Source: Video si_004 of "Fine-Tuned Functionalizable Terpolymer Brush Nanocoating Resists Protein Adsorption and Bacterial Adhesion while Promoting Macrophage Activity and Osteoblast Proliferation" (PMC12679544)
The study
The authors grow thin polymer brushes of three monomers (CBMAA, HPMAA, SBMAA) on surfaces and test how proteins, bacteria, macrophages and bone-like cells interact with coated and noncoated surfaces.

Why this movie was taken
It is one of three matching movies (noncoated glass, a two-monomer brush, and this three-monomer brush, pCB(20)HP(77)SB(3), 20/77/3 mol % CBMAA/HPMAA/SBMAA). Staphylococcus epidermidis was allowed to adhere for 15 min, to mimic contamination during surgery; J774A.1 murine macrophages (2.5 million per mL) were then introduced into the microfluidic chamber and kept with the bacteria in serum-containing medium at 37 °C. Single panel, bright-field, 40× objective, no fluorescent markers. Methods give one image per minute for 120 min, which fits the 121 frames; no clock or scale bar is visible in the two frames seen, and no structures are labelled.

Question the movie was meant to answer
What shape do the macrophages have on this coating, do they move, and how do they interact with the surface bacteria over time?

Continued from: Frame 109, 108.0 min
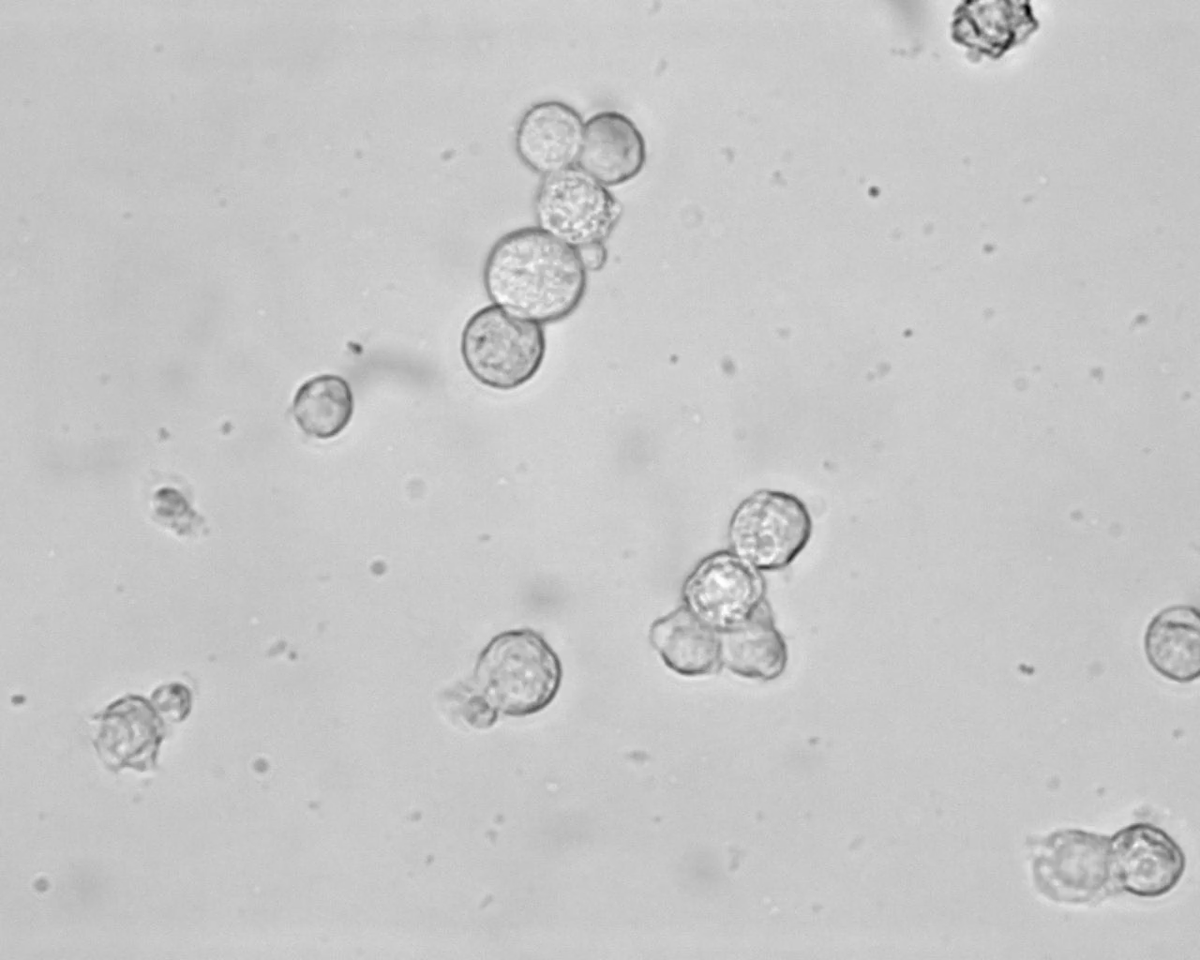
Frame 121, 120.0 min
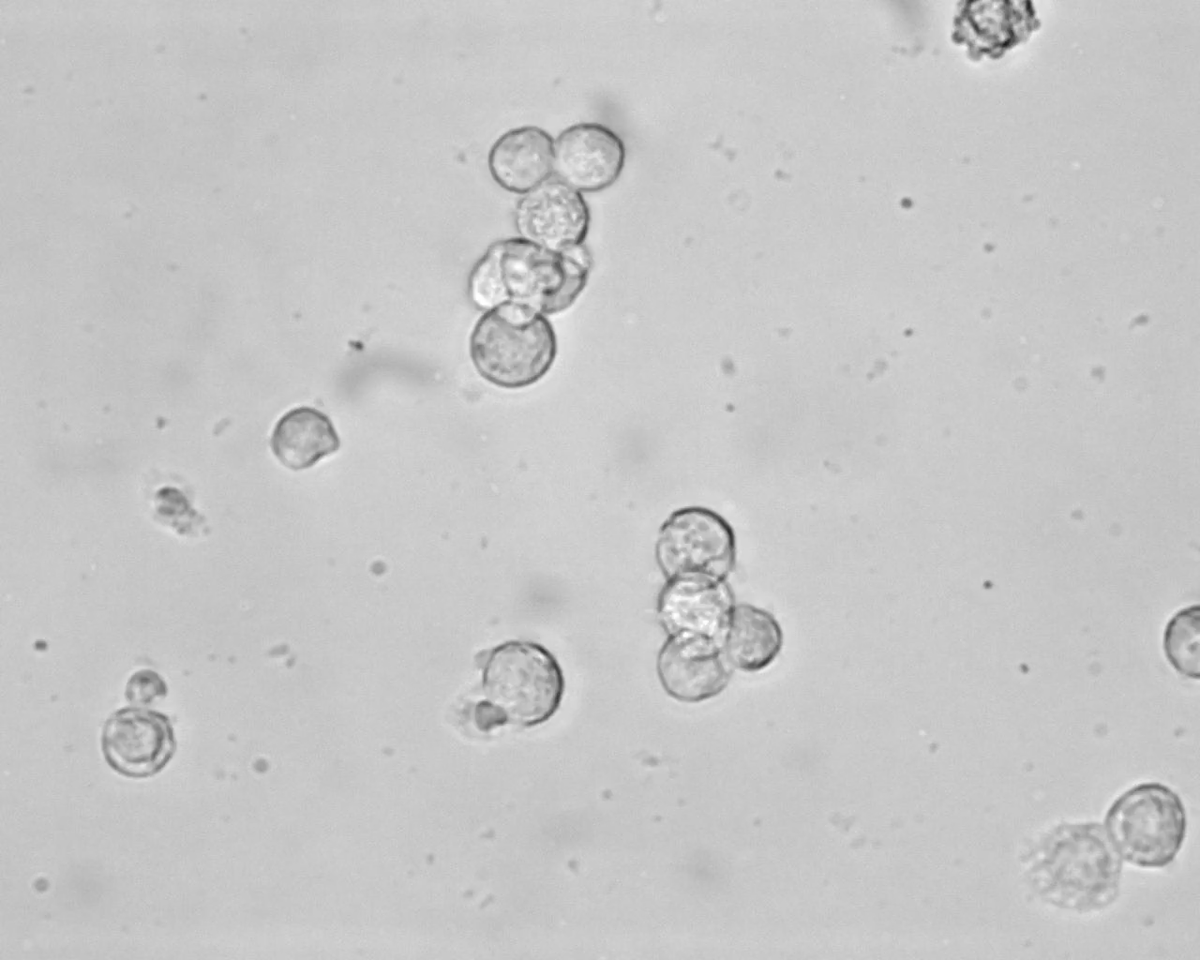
A third macrophage has probably divided: the large granular cell of the chain. It stays a big sphere until 112 min, narrows by 114 min, and at 116 min shows a smaller round body inside a pale crescent. By 118 min two overlapping bodies project to opposite sides, one bright and out of focus, and both remain lobed at 120 min. This fits cleavage along an axis tilted out of the surface plane, which would stack the daughters, but no furrow is visible and severe blebbing is possible.

The earlier division's presumed daughters round up and separate enough to strengthen that reading. The remnant-bearing macrophage's corner peaks around 114–116 min, then mostly withdraws; the far-left cell also rounds up. The lacy cell fans out at 112 min, then gathers into a fringed disc.

After two hours, most macrophages are still round and bound to each other, moving mainly by rolling or drift. Candidate cocci remain scattered, some fixed and some mobile, with no visible uptake.

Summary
Macrophages normally spread by anchoring actin-driven protrusions through integrins to adsorbed proteins. This brush probably offers few such anchors, and in this movie cortical activity rarely became traction. At 0 min most J774A.1 cells were round, and most still were at 120 min. Between these times, bulges, corners and spikes formed and withdrew within minutes, and cells moved mainly by rolling, rocking or drift. Contacts between cells outlasted contacts with the surface: lone cells paired by about 31–38 min, a trio formed by 42 min, and two pairs joined into a chain by 77 min. One macrophage was the exception: it spread into a thin sheet at 53–54 min, then repeatedly gathered and reopened it without leaving its place. The macrophages stayed viable enough to proliferate. One cleaved from about 61 min, its presumed daughters separating by 77–88 min; a second furrowed by 92 min; a third division, around 114–118 min, is less certain. One cell became persistently blebbed and ragged from 44 min, probably dying. Candidate cocci were few, some fixed and others moving, with no visible uptake.

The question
On this three-monomer brush the macrophages stay mostly round, make transient protrusions and show no clear directed crawling. They do change position, but mainly by rolling or drifting, and they aggregate. The 0, 38 and 120 min frames show the persistent roundness; 15, 38 and 74 min show displacement and pairing; 54 min shows the one clearly spread cell. In the matching movies, several macrophages on noncoated glass spread within minutes and some elongate, although others stay round for two hours, while those on the two-monomer brush look round and clustered as here. Shape is answered clearly and movement largely, although flow was not measured. Interaction with bacteria is answered only partly. The same count that finds about 150–270 coccus-like dots per field on glass finds about 10–25 here, so there was little to ingest. Particles briefly touched macrophages (13 and 31 min) without visible capture, but unlabelled cocci cannot be told from debris, and internalised ones could be missed. With one field per surface, the coating's effect is suggested rather than proven.

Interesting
1. Macrophages divide without spreading (61–63, 92–95 and perhaps 114–118 min). Proliferation may need little adhesion in this line, which is transformed, and mitotic HeLa cells weaken matrix adhesion while strengthening adhesion to neighbours (PMC10104879). I am confident of the second division, fairly confident of the first, whose daughters have about the expected size, and unsure of the third. A DNA label with a midbody marker, plus division counts on each surface, would test this.

2. Two macrophages hold dying bodies without swallowing them. One shows a possible cup at 43–45 min that is gone by 46 min, and keeps its remnant for nearly two hours; the far-left cell seems to wrap another body at 99–101 min, then leaves it outside. Recognition without engulfment could mean that efferocytosis stalls when a cell lacks anchorage. The attachment is clear; the stalled cups are a guess. Annexin V, an actin reporter and pH-sensitive labelling of dying cells, compared on glass and brush, would test it.

3. One cell spreads where its neighbours do not. A pale sheet appears at 53–54 min, gathers and reopens several times, and ends as a fringed disc. I am fairly confident that it is alive, because cells on noncoated glass open into the same sheet and a lysed ghost should not regain a sharp edge. It may sit on a coating defect or on debris, or the cell may differ. A viability dye, an adhesion reporter and surface mapping would decide.

